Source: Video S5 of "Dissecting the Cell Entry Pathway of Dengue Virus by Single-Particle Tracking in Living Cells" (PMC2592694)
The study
The authors follow single fluorescently labelled dengue virus particles (serotype 2, strain S1) in living cells together with fluorescent markers of endocytic structures, to examine how the virus enters cells, moves between compartments and fuses.

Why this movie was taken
It is one of several examples of single virus particles imaged in BS-C-1 cells (African green monkey kidney) co-expressing Rab5-eCFP and Rab7-eYFP at 37°C or similar live conditions (temperature not stated for this clip). Red is the lipophilic dye DiD in the viral membrane; it is partly quenched and brightens on membrane fusion. Green is Rab7-eYFP, a marker mainly of late endosomes. Rab5-eCFP, mainly an early endosome marker, was also recorded but is not displayed. Single merged panel; a white circle surrounds the tracked particle, and an arrow is added by the authors at one moment. Only frames with DiD and YFP excited simultaneously are included. Playback is 10× real time; no clock is printed, and the exact frame interval and scale are not given.

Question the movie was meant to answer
Does the Rab7 signal at the tracked virus particle change over time, and if so, in what manner?

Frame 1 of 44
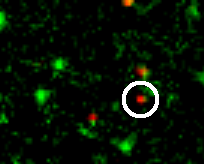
Dengue virus is being carried through the endocytic pathway of a living kidney cell, and the tracked particle currently sits in a compartment with little Rab7. From other work, dengue enters mainly through clathrin-coated pits and is delivered to early endosomes, where Rab5 organises fusion and sorting. As these mature, Rab5 gives way to Rab7, which recruits the machinery for transport and fusion with late endosomes and lysosomes. Falling pH then triggers the viral E protein to fuse the viral and endosomal membranes; fusion would dilute the quenched DiD and brighten it.

The circled virus shows a compact DiD spot with only a faint fringe of Rab7 on one side, so its carrier is probably an early endosome or one just starting to acquire Rab7. Rab5 is not displayed, so this cannot be confirmed. Neighbouring particles differ: one at the edge of the field overlaps strongly with Rab7, the one nearest the tracked virus overlaps partly, and another has Rab7 mostly beside it. Several bright Rab7 endosomes carry no detectable virus and are potential fusion partners.

The experiment asks whether Rab7 builds up gradually on the virus's own endosome, by recruitment from the cytosol, or arrives suddenly, by fusion with a Rab7-positive endosome.

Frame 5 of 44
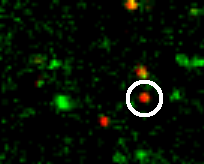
The tracked virus is still in a Rab7-poor carrier, and no lasting Rab7 acquisition has begun. A small Rab7 patch lies beside the virus early in the interval but soon disappears, and the partial overlap that follows on the DiD spot fades again. This could be a brief contact between endosomes, a weak or fluctuating Rab7 pool, or signal noise; none amounts to compartment fusion. DiD shows no abrupt brightening, so there is no sign of membrane fusion by the virus.

The surrounding endosomes are much more mobile. One large Rab7 endosome without detectable virus shifts back slightly, then travels toward the tracked virus's side of the field, probably carried by microtubule motors. The untracked virus that had Rab7 beside it moves away from that structure, suggesting the two were separate compartments. The tracked virus and its nearest neighbour barely move. Such traffic brings potential fusion partners closer, but the tracked carrier has not merged with one.

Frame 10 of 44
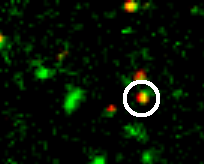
The tracked virus's carrier abruptly acquires Rab7, probably by merging with a small, dim Rab7-positive endosome. Up to frame 7 overlap only flickers around its starting level; it then jumps within two frames to roughly three times that level and stays there, just as the authors' arrow appears (frames 7–8). The Rab7 arrives off-centre: a faint patch appears against the virus on the side toward its nearest neighbour, where a small patch lay at the start, and overlap builds from that side. A step that begins as a lateral patch is expected when a Rab7 compartment docks and fuses. In retrovirus-carrying endosomes, stepwise Rab7 gain came from fusion with Rab7-positive endosomes, in contrast to gradual accumulation (PMC4065388). Fast local recruitment from the cytosol is not excluded, because the donor is dim and part of the space around the virus is hidden by the circle. The large Rab7 endosome moves closer, retreats slightly and elongates, but stays well separated, so it is not the donor.

DiD does not flare, so there is no sign of viral membrane fusion. Another virus jumps toward the tracked one, then drifts partly back, with weak Rab7 beside it; its carrier is mobile despite carrying little Rab7.

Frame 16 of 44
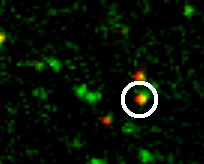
The tracked virus's carrier keeps the Rab7 it gained in the step, so this was a lasting acquisition and not a passing contact. Rab7 climbs a little further, peaking around the middle of the interval at about four times its starting level and covering nearly the whole DiD spot, then settles about a third lower and leans to one side again. A rapid rise, a short overshoot and a plateau fit the merger of a small Rab7 endosome whose membrane then redistributes around the carrier; continued recruitment from the cytosol could add to it. Several other viruses show Rab7 displaced to the same side, so part of this offset may be channel misalignment rather than a Rab7 patch on the endosome.

The large Rab7 endosome creeps closer and changes from an elongated body to a two-lobed one, either by remodelling or because it is two docked endosomes. It never touches the tracked carrier, so it cannot have supplied this Rab7.

The mobile virus moves away from the tracked one and shows more Rab7 overlap, variably. The tracked virus's DiD does not flare, so there is still no sign of viral fusion.

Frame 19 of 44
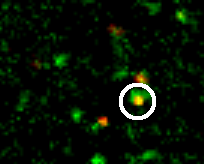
The tracked virus's carrier holds its Rab7 plateau and climbs back toward the earlier peak, without exceeding it, while its Rab7-positive membrane extends beyond the virus. A small patch beside the DiD spot becomes brighter and elongated, then spreads into a crescent along one side, while the spot itself overlaps Rab7 almost completely. The virus probably sits at one edge of a larger endosome, as expected if its carrier has merged with another compartment, although a small Rab7 vesicle docked or fusing there would look similar. The earlier suggestion of channel misalignment cannot explain all of this: the virus nearer the large endosome ends with a Rab7 patch on the opposite side.

The two-lobed Rab7 endosome dims and loses its outline, by fragmenting, moving or leaving focus. A compact Rab7 endosome then appears farther from the tracked virus, but its origin is unclear. No bright body is seen crossing to the carrier, so any Rab7 added here came from the cytosol or from dim vesicles.

The tracked virus's DiD does not flare, so viral membrane fusion is still not evident.

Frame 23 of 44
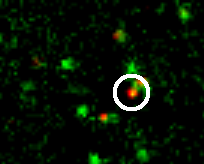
The tracked virus's carrier still holds Rab7, but the extra Rab7 membrane beside it does not persist. The crescent shrinks toward the neighbouring virus and is nearly gone one frame before the end, while Rab7 still covers most of the DiD spot. This weakens my earlier picture of a single larger endosome; the crescent was more likely a transient tubule, a docked vesicle or part of the neighbour's carrier.

In the last frame the tracked virus shifts toward that neighbour, its Rab7 overlap drops to one side, and a Rab7 bridge lies between the two. They may be making contact, but fusion is not shown, and one weak frame is not evidence of Rab7 loss. A nearby Rab7 endosome fluctuates in brightness and stays separate.

Elsewhere, the mobile virus overlaps more with Rab7, while another virus loses overlap as Rab7 appears on its opposite side, so carriers' Rab7 content does not change in step. The tracked virus's DiD still shows no flare.

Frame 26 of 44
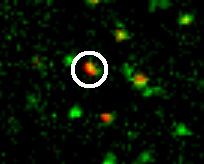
The tracked virus's carrier breaks away from its neighbour and makes a rapid run, taking Rab7 with it. For two frames the pair stay side by side, with Rab7 still between them. Between the last two frames the tracked virus jumps more than three of its own widths while the neighbour stays roughly in place. The possible contact in my last note therefore did not leave the two viruses in one compartment.

Because Rab7 still covers much of the DiD spot after the jump, with a faint fringe on the trailing side, it sits on the virus's own carrier or something attached to it, not on a structure that merely lay nearby. The level is nevertheless about a third below the earlier plateau, while the neighbour now carries more Rab7 than before the approach. Some Rab7 membrane may have been shared or handed over during contact, although fluctuation and the Rab7 lying between them could give the same result.

So fast a displacement suggests motor transport along microtubules; in other systems Rab7 effectors link endosomes to dynein or kinesin, but the direction relative to the nucleus is unknown here. The spot is stretched roughly along its path, by motion during exposure or carrier deformation. It now lies near a Rab7 endosome without touching it, and DiD shows no clear flare.

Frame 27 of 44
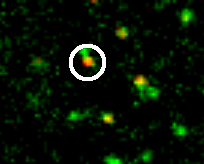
The tracked virus's carrier slows after its rapid run and now touches a bright Rab7 structure. The virus advances only about half its own width, against several in the previous step, and its stretched DiD spot becomes compact again, so at least part of that elongation was probably motion.

The Rab7 endosome that lay close by without touching has gone from its former place, and a Rab7 patch of similar brightness now adjoins the virus. The simplest reading is that this endosome moved in and docked, but a Rab7 tubule extending from the carrier would look similar. The patch stays distinct from the DiD spot, so fusion is not shown. The carrier already held Rab7 before this contact, so the patch cannot explain the earlier gain.

Another virus, near a separate Rab7 endosome, overlaps more with Rab7 than one frame ago, which may be fluctuation. The tracked virus's DiD does not flare.

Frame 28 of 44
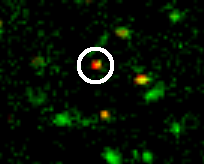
The tracked virus's carrier turns back and leaves the Rab7 structure it was touching, so that contact did not end in stable fusion. The virus retreats somewhat less than its own width, roughly back along the line of its earlier run, and the bright patch that adjoined it is gone. Only faint Rab7 remains on the side of that contact, with a dim streak farther off that may be the same endosome moving away or leaving focus. A Rab7 tubule that retracted or broke off would look similar. Such a reversal is compatible with opposing motors on one carrier.

Rab7 at the virus falls by nearly half and is confined mainly to the side it is now moving toward. The carrier may have lost Rab7 membrane with the departing structure, or a small Rab7 domain may lie off-centre from the virus; overlap has dipped and recovered before, so one frame does not show lasting loss. The DiD spot looks purer mainly because Rab7 overlap fell; it does not flare, so viral fusion is still not evident.

Elsewhere, a Rab7 endosome that touched another virus now lies clearly apart from it, while that virus keeps its own Rab7, another contact without evident merger.

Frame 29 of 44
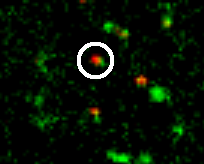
The tracked virus's carrier slows, shifting about half its own width sideways to its last step, and its Rab7 signal sinks to about the level it had before the arrow. What remains lies on the same side of the virus as in the last frame and extends just beyond the DiD spot as a small patch. This could be a Rab7 domain or larger endosomal membrane lying off-centre from the virus, or a small docked vesicle; because another virus also shows Rab7 on roughly this side, slight channel misalignment may exaggerate the offset.

The carrier may have shed Rab7-rich membrane when it parted from the structure it had touched. But its DiD is also somewhat dimmer, which suggests that it has moved partly out of focus. The neighbouring virus, which is nearly stationary, loses about half of its Rab7 overlap, and another virus moves about its own width and goes from nearly complete overlap to partial overlap with a short Rab7 tail. With several carriers dimming together, reversed maturation is not established.

A compact Rab7 endosome appears beside a third virus, possibly the dim streak seen earlier. The tracked virus's DiD shows no flare.

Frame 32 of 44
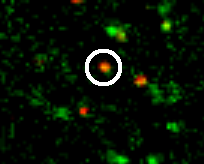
The tracked virus's carrier starts to regain Rab7 and moves again, after another frame near its starting Rab7 level. The offset Rab7 patch dims while overlap builds over the last two frames, reaching only about half of the earlier plateau, so recovery is under way but incomplete. A return into focus, or a Rab7 domain moving around the carrier, could explain this; so could renewed recruitment or merger of a small docked vesicle. No bright Rab7 endosome arrives. The carrier barely moves for two frames, then steps somewhat less than its own width toward the side where the patch lay, probably a short motor-driven move.

Another virus first overlaps strongly with Rab7, then loses most of that overlap while a separate Rab7 endosome approaches without touching it, so carriers still vary independently. The compact Rab7 endosome beside a third virus spreads into fainter patches, by fragmentation or leaving focus. The tracked virus's DiD does not flare.

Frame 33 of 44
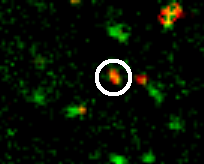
An intensely DiD-positive body, several times larger than a single virus spot, appears abruptly beside an untracked virus near the edge of the field. One frame ago that virus was a compact, Rab7-overlapping DiD spot next to a dim Rab7 endosome; its Rab7 is still in the same place, now at the margin of the bright body, which covers the place where the dim endosome lay. The simplest reading is that a virus aggregate, or an endosome loaded with dye, has moved in from outside the field or focal plane. Fusion of a virus with dequenching and spread of DiD into that endosome would also brighten and enlarge the signal, so both must be kept open; fusion should leave no intact compact virus behind. The holes and mottling inside it are display overflow of very bright DiD, so they say nothing about Rab7 inside.

The tracked virus shows no such flare. Its carrier continues its motor-like run in the same direction, advancing about its own width and keeping Rab7. Its DiD spot again stretches along the path, probably motion blur.

Another virus gains Rab7 overlap as the approaching Rab7 endosome reaches it; docking is likely, but merger is not shown.

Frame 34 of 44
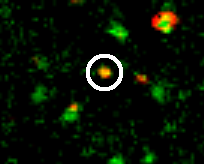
The tracked virus's carrier reverses, stepping back somewhat less than its own width along the path it had just taken, while the nearest virus stays almost in place. Its DiD spot becomes compact again and overlaps Rab7 almost completely, at a level close to the plateau it held before its dip, so the Rab7 travels with the carrier in both directions and the earlier stretching was probably motion blur. It recovers this Rab7 without touching a bright Rab7 endosome, which fits a return into focus, a shift of an attached Rab7 domain, or recruitment better than a new merger. DiD does not flare.

The large DiD-positive body near the edge of the field persists beside the compact Rab7-positive virus, still abutting or overlapping it. Its apparent rim around a Rab7-rich interior is display overflow with that virus's Rab7 showing through, so it does not show dye spread around an enlarged endosome.

The virus reached by a Rab7 endosome stays attached as the pair pivots, supporting docking or a shared compartment more than chance overlap.

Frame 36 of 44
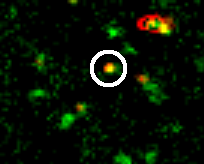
The tracked virus's carrier slows while keeping its high Rab7 level, so Rab7 stays on whether the carrier is running or nearly still. It moves only about half its own width over two frames. Rab7 covers nearly all of the DiD spot, and a faint fringe switches sides, too weak to count as a new contact. DiD does not flare.

A Rab7 endosome nearby stretches out a tail, and one frame later two separate Rab7 bodies lie there, the smaller one closer to the tracked carrier but not touching it. This looks like tubulation and fission, which would release a potential fusion partner, although two docked endosomes parting would look similar.

The virus whose Rab7 endosome stayed attached through the pivot separates from it and keeps some Rab7 of its own, so a shared compartment now looks unlikely. Another Rab7 endosome elongates up to the tracked virus's nearest neighbour.

The intensely DiD-positive body near the field edge slides along beside the compact Rab7-positive virus, which now shows as a distinct lobe at one end. The pair resolving side by side favours two neighbouring objects over one enlarged, fused endosome, although they may be docked.

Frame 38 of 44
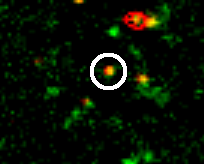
The tracked virus's carrier is nearly stationary and still holds its Rab7. It moves only a fraction of its width over two frames, while overlap leans slightly to one side, within its usual flicker. DiD does not flare. The two nearby Rab7 bodies stay apart, so their separation was real, and neither touches the carrier.

The nearest virus gains Rab7 over both steps, until most of its DiD spot overlaps, while the elongated endosome beside it stays close and abuts it again at the end. Membrane or Rab7 transfer during docking is plausible, but recruitment or chance overlap is not excluded. Another virus briefly regains contact with its endosome, then moves off as that endosome thins into two weak pieces.

The intensely DiD-positive body near the field edge travels more than a virus width with the compact Rab7-positive virus trailing at one end. Moving together suggests that the two are docked or share a carrier, but each keeps its own DiD, and the body itself shows little reliable Rab7.

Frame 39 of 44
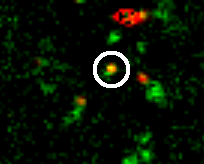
The tracked virus's carrier stays in its Rab7-positive state and is nearly still, moving less than a third of its width. Rab7 again covers almost the whole DiD spot, and a small patch appears just beyond one edge. This could be a small domain, a tubule or a docked vesicle, but similar patches have come and gone, so I would not call it new acquisition. One compact Rab7 endosome edges closer without touching. DiD does not flare.

The nearest virus loses most of the Rab7 overlap it had just gained, while its neighbouring endosome gathers from an elongated body into a compact one, still close beside it. That weakens my suggestion of Rab7 transfer: chance overlap or transient docking fits better. Another virus again abuts its endosome, whose two pieces now look continuous, so they were probably linked or docked.

The intensely DiD-positive body keeps moving, still with the compact virus at its trailing end, which supports docking or shared transport. The virus shows less Rab7 than before, within the flicker seen elsewhere or from defocus.

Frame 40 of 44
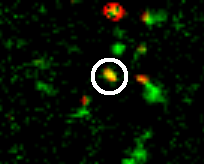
The tracked virus's carrier keeps its Rab7 and moves again, advancing about half its width onto the place where the small Rab7 patch lay. That patch is no longer distinct, so it may have merged or simply been covered. The DiD spot stretches obliquely to its path, so carrier deformation may contribute besides motion blur. A compact Rab7 endosome moves the same way but stays separate, and DiD does not flare.

The intensely DiD-positive body rounds up and pulls away from the compact virus, which is left behind as a small DiD spot against a Rab7 endosome. Because the compact virus emerges with its own DiD and Rab7, it probably did not fuse; the bright body was most likely a separate virus aggregate or dye-loaded compartment that arrived, travelled alongside it and left. Fission of one labelled compartment would look similar and remains possible.

The nearest virus regains Rab7 overlap beside its endosome, while another loses it, within their usual flicker.

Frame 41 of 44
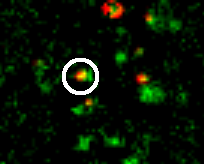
The tracked virus's carrier makes another fast run, covering a little over two of its own widths in one step, and its Rab7 goes with it. The nearest virus and its large Rab7 endosome barely move, so this is directed transport of one carrier, probably by microtubule motors. The DiD spot stays compact, so most of the movement probably fell between exposures.

Rab7 now overlaps the trailing side of the virus, with a distinct patch just behind it and little at the leading edge. DiD and YFP were excited together, so a time lag between channels cannot explain this. A trailing membrane domain or tubule, or a small vesicle met or towed by the carrier, is plausible. The compact Rab7 endosome that had moved with the carrier is left behind, so it was not attached. DiD does not flare.

The intensely DiD-positive body and the compact virus it left stay apart, which supports two separate objects. Another virus gains Rab7 overlap beside its endosome, within its usual flicker.

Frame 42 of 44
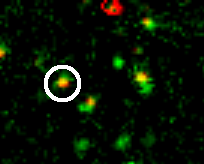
The tracked virus's carrier is still on its run, covering about one and a half of its own widths in roughly the same direction, slightly slower than in the last step. Continued travel over two steps supports directed motor transport along a microtubule. Its Rab7 goes with it: overlap now covers most of the DiD spot, with faint Rab7 around one flank and toward the leading side. The patch that trailed it is gone, but no Rab7 remains at the place it occupied, so it was probably not a stationary vesicle left behind. A flexible membrane domain that swung round or retracted fits better, though a towed vesicle could have merged or left focus. DiD does not flare.

The virus beside the large Rab7 endosome now overlaps Rab7 almost completely while that endosome shrinks. Membrane remodelling or merger is possible, but earlier gains there reversed. Another Rab7-positive virus appears at the field's edge. The compact virus left by the intensely DiD-positive body gains Rab7, while that body stays bright and separate.

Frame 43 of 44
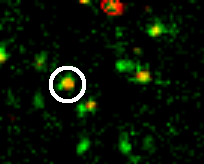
The tracked virus's carrier has nearly stopped after its two-step run and still holds its Rab7. It moves less than half its own width, as if the motors had stalled or detached, and Rab7 covers almost the whole DiD spot evenly. A faint fringe on one flank in the last frame is now a distinct small patch at almost the same offset from the virus. It therefore moved with the carrier, which favours an attached Rab7 domain or short tubule, though a docked vesicle remains possible. DiD does not flare.

Elsewhere, one virus shifts onto the side where its Rab7 lay and now overlaps it nearly completely, as if the two were converging in one compartment, although earlier gains like this reversed. Another virus keeps its Rab7 while the patch beside it disappears, and a compact Rab7 endosome stretches toward it without clear contact. The intensely DiD-positive compartment stays in place, its origin still unresolved.

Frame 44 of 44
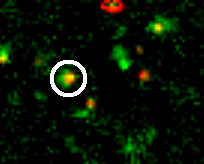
The tracked virus's carrier ends the movie Rab7-positive, at about the plateau it reached soon after the arrow. Its Rab7 has survived pauses, runs and repeated contacts, although it sank to its starting level for a few frames around frames 29–30 before recovering. It creeps less than half its own width, while Rab7 still covers most of the DiD spot. The small attached patch gives way to a broader, dimmer crescent on the same flank, as expected if the virus sits at one side of a larger Rab7 membrane. Docking or spreading of a small vesicle would look similar. DiD has not flared; since the spot is already at the display ceiling, only a large brightening or spread could have been seen, and this virus shows none.

Neighbours do not follow suit: one virus loses most of its Rab7 overlap as the nearby endosome becomes two-lobed and swings away, and the nearest virus's adjoining Rab7 flattens and separates.

Overall, Rab7 on the tracked carrier rose in one abrupt step at the arrow and then largely persisted with fluctuations. A step of this kind fits merger with a small, dim Rab7-positive endosome better than slow recruitment during maturation, but the donor is not clearly resolved, and undisplayed Rab5 prevents testing for a Rab5-to-Rab7 switch.

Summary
After uptake, dengue virus travels in endosomes that mature from Rab5-rich to Rab7-rich carriers. In other work, their falling pH triggers viral membrane fusion. No clock is given, so times are frame numbers.

The tracked virus began in a Rab7-poor carrier (frames 1–7). Rab7 then jumped about threefold within two to three frames as the authors' arrow appeared (frames 7–8), starting as a patch on one side of the virus, and peaked at about four times the starting level at frame 13. It stayed high to frame 22, with a Rab7 crescent beside the virus at frame 19. It fell by about a third in frames 23–27, reached its starting level at frames 29–30, and was back near the plateau from frame 34 to the end.

The carrier barely moved at first, then broke from a neighbouring virus in a fast run (frame 26). It touched a bright Rab7 structure at frame 27 and turned back from it at frame 28, ran and reversed again (frames 32–34), and made a second fast run (frames 41–42), taking Rab7 with it, probably on microtubule motors.

Its DiD never clearly flared, so its fusion was not evident. A large, intensely DiD-positive body appeared beside another virus at frame 33 and separated from it by frame 40, leaving a compact virus, so it was most likely an arriving aggregate and not a fusion event.

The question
Rab7 at the tracked virus does change, and it does so abruptly. It is low in frames 1–7, steps up at about frame 8 and largely persists. Travel of Rab7 with the virus through the runs at frames 26 and 41–42 shows that it belongs to the carrier or something attached to it.

The timing argues against slow accumulation. In the companion movie of gradual Rab7 accumulation the signal climbs unevenly over more than ten frames; here most of the change takes two to three. If frames are 2 s apart, as in that companion, the step took about 4–6 s, whereas Rab conversion takes about 4 minutes in enlarged endosomes of human cells (PMC8635980). Stepwise Rab7 gain on retrovirus-carrying endosomes came from fusion with Rab7-positive endosomes (PMC4065388). Merger with a small Rab7-positive endosome, seen first as a patch on one side of the virus, therefore fits best. No bright donor is resolved, part of the space is hidden by the circle, and the signal is noisy, so rapid recruitment is not excluded. The large nearby endosome never touched the carrier, and the contact at frame 27 came too late to explain the gain. Undisplayed Rab5 prevents judging a Rab5-to-Rab7 conversion.

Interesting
1. The carrier made its fast runs only after gaining Rab7, and reversed several times. Rab7 effectors may recruit motors, but the delay and the Rab7-positive pauses argue against a simple switch. Confidence in motor transport is fairly high; in Rab7 control, low. Tracking many carriers with labelled microtubules, with and without Rab7 or dynein inhibition, would test this.

2. Rab7 sank to its starting level at frames 29–30, just after the carrier left a Rab7 structure, and recovered by frame 34. The virus's DiD was also about 15% dimmer and a neighbour lost Rab7 overlap at the same time, so partial defocus is likely; shedding of Rab7 membrane followed by reacquisition is the alternative. Confidence is low. Fast three-dimensional imaging with a membrane cargo label would separate them.

3. Viruses repeatedly touched Rab7 endosomes and then parted (frames 27–28 and 34–36). This could be tethering, brief fusion with exchange, or overlap in projection. Separation is clear; the mechanism is not. Faster super-resolution imaging with a fluid cargo tracer, with and without HOPS tethering-complex depletion, could distinguish these.

